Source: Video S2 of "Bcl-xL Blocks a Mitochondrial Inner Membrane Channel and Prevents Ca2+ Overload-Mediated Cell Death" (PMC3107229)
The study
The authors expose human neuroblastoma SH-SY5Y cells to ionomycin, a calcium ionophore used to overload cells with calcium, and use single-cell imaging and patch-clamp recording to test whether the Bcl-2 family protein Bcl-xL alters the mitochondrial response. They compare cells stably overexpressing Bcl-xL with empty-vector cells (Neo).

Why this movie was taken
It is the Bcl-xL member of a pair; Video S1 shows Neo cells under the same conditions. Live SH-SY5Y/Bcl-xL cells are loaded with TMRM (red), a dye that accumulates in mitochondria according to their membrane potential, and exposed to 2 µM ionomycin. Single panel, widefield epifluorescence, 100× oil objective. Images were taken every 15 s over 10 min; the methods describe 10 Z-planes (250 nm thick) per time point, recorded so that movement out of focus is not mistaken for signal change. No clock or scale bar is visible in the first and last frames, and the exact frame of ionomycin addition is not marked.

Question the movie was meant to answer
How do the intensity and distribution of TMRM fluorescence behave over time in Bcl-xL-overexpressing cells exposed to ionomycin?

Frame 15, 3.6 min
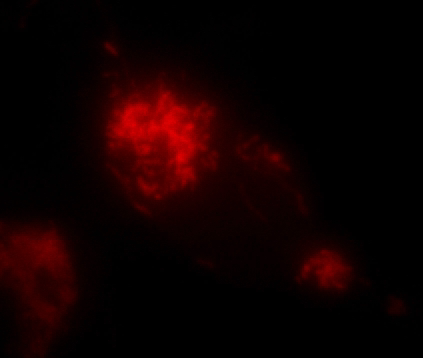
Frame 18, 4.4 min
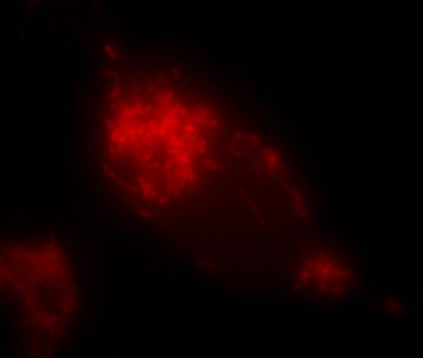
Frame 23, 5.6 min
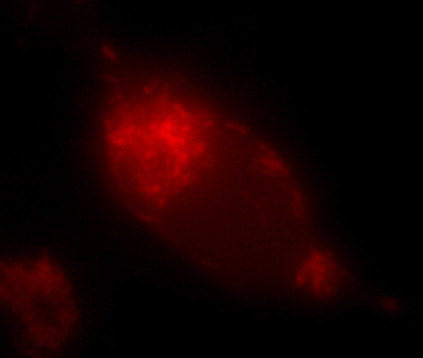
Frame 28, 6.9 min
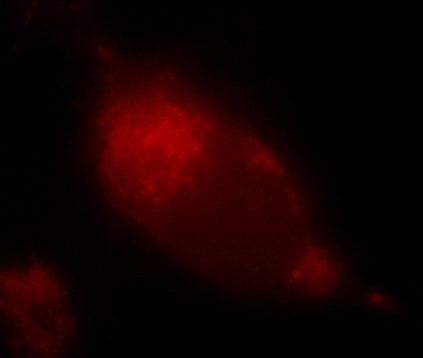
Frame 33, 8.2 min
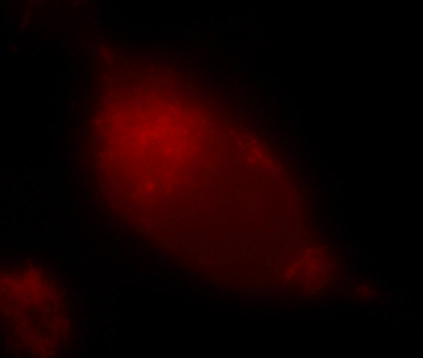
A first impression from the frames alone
Neighbour contracts but keeps a dark nuclear area and structured mitochondria. Seen: the neighbour's upper edge draws back from about 2.8 min, as haze begins in the main cell. It ends as a compact ring of structured mitochondria around a dark centre, with no comparable haze. Inference: both cells may have received calcium, with contraction separated from dye release. The difference could lie in Bcl-xL level, dye load, calcium load or respiratory reserve. If the neighbour is the better protected cell, one main cell per movie could misrepresent the population.

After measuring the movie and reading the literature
Neighbouring cell keeps its mitochondrial dye pattern
In one movie of two calcium-overloaded cells, the mitochondrial dye of the main cell spreads through the cell while the one neighbour slides away and dims but keeps its mitochondrial pattern, although some weaker dye spread in it cannot be ruled out.

The tests that would explain this finding cannot be run: there is no calcium or Bcl-xL reading in these two cells, no separate Z-planes and no untreated bleaching control. One test that could be run came out partly against it. If the neighbour only faded, the gap inside it should darken in step with the surrounding mitochondria. It does not: gap/ring rises from 0.63 to 0.75, and fitting both levels asks for haze of 6-16% of the early bright level, against 20-22% in the main cell. I therefore withdraw my earlier bound of about 5%.

What remains is a difference in pattern, in 1 neighbour against 1 main cell. The main cell's dye spreads into its clear area, from 0.3 to about 40 counts, and its mitochondrial detail falls from 0.095 to 0.030, the noise floor. The neighbour's detail hardly falls: 0.077 to 0.071, or 0.091 to 0.086 in a disc moving with the cell. That is more than the fitted haze predicts (0.064-0.076), so the two tests disagree. Weaker or later release is the fairest reading; complete absence is not shown.

Two words in the finding need correcting. The neighbour scarcely contracts. Top edge, band, gap and lower rim move 41-59 pixels together, with about 15% shortening, and part of the cell leaves the frame. The stage is not the cause, as the main cell shifts only about 10 pixels. The gap is 19-31 pixels wide and never dark, and is not shown to be the nucleus.

The neighbour also dims, its bright band to 65%. Its band-minus-gap contrast ends at 47%, close to the main cell's 42%. By a contrast measure like the paper's it would not look much better protected.

In the one other TMRM movie, from Neo cells, two cells are again out of step, with the neighbour filling first. The sliding with retained detail is not seen there (0 of 1). Variable timing of TMRM release between cells after calcium overload is already described in single neurons, so ordinary asynchrony is the simplest account, at about even odds.

The paper does not mention the neighbour, and Fig 5 crops it out. Fig 8 does average 15 cells, so the worry that one cell misrepresents the population touches the movie and Fig 5, not the whole case. This is a small caution from one truncated cell; its cause is unknown.

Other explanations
1) Both cells release dye to a more similar extent, and focus, lower brightness or overlying mitochondria make the neighbour look better kept (about 25%). FOR: gap/ring 0.63->0.75, fitted haze 6-16%, contrast 47%; neighbour blurrier and dimmer (p95 88 v cluster mean 157). AGAINST: detail stays above the fitted prediction (0.086 v 0.064-0.076).
2) Slow mild depolarisation or plasma-membrane depolarisation with dye leaving the cell, or bleaching and leak after washing (about 15%). FOR: dimming. AGAINST: nothing decisive; no untreated control.
3) The neighbour had no effective calcium rise and merely moved (about 10%). FOR: no calcium recorded, it was already drifting. AGAINST: same bath, and sliding starts within about 1 min of the main cell's haze.
Movement: translation of 41-59 px against about 15% shortening; retraction to an off-frame anchor, loss of attachment and myosin contraction are not separable. Greater light damage to the brighter main cell cannot be excluded.

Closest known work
Nearest opened: PMC9313431. Single rat cortical neurons imaged with TMRM under glutamate; depolarisation timing differs between cells ('stochastic') and coincides with calcium deregulation. Same: cell-to-cell asynchrony of dye release after calcium overload. Different: neurons, glutamate, quench-mode dye, no Bcl-xL. Left as new: only one SH-SY5Y/Bcl-xL neighbour that slides while keeping detail, unexplained. PMC3107229 (source, opened): asynchrony between mitochondria and delayed average loss. PMC9647522 (opened in passages): ferutinin depolarises HAP-1 mitochondria within minutes; passages read do not address asynchrony. PMC5348499 (opened in passages): myosin-dependent contraction and neurite retraction in PC12 cells and neurons after H2O2; not ionomycin or TMRM. 9 searches used; absence in them is not proof of absence.

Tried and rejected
Withdrawn: my earlier bound of about 5% haze in the neighbour, which rested on detail alone; fitting gap and ring gives 6-16%. Withdrawn: dismissing the rise in gap/ring ratio; it dips at f17-20 (0.67) but is 0.75 at the end. Rejected: stage drift, saturation, main-cell haze raising field background. First detail measure included mask edges and was replaced. True area change cannot be measured because the cell leaves the frame.

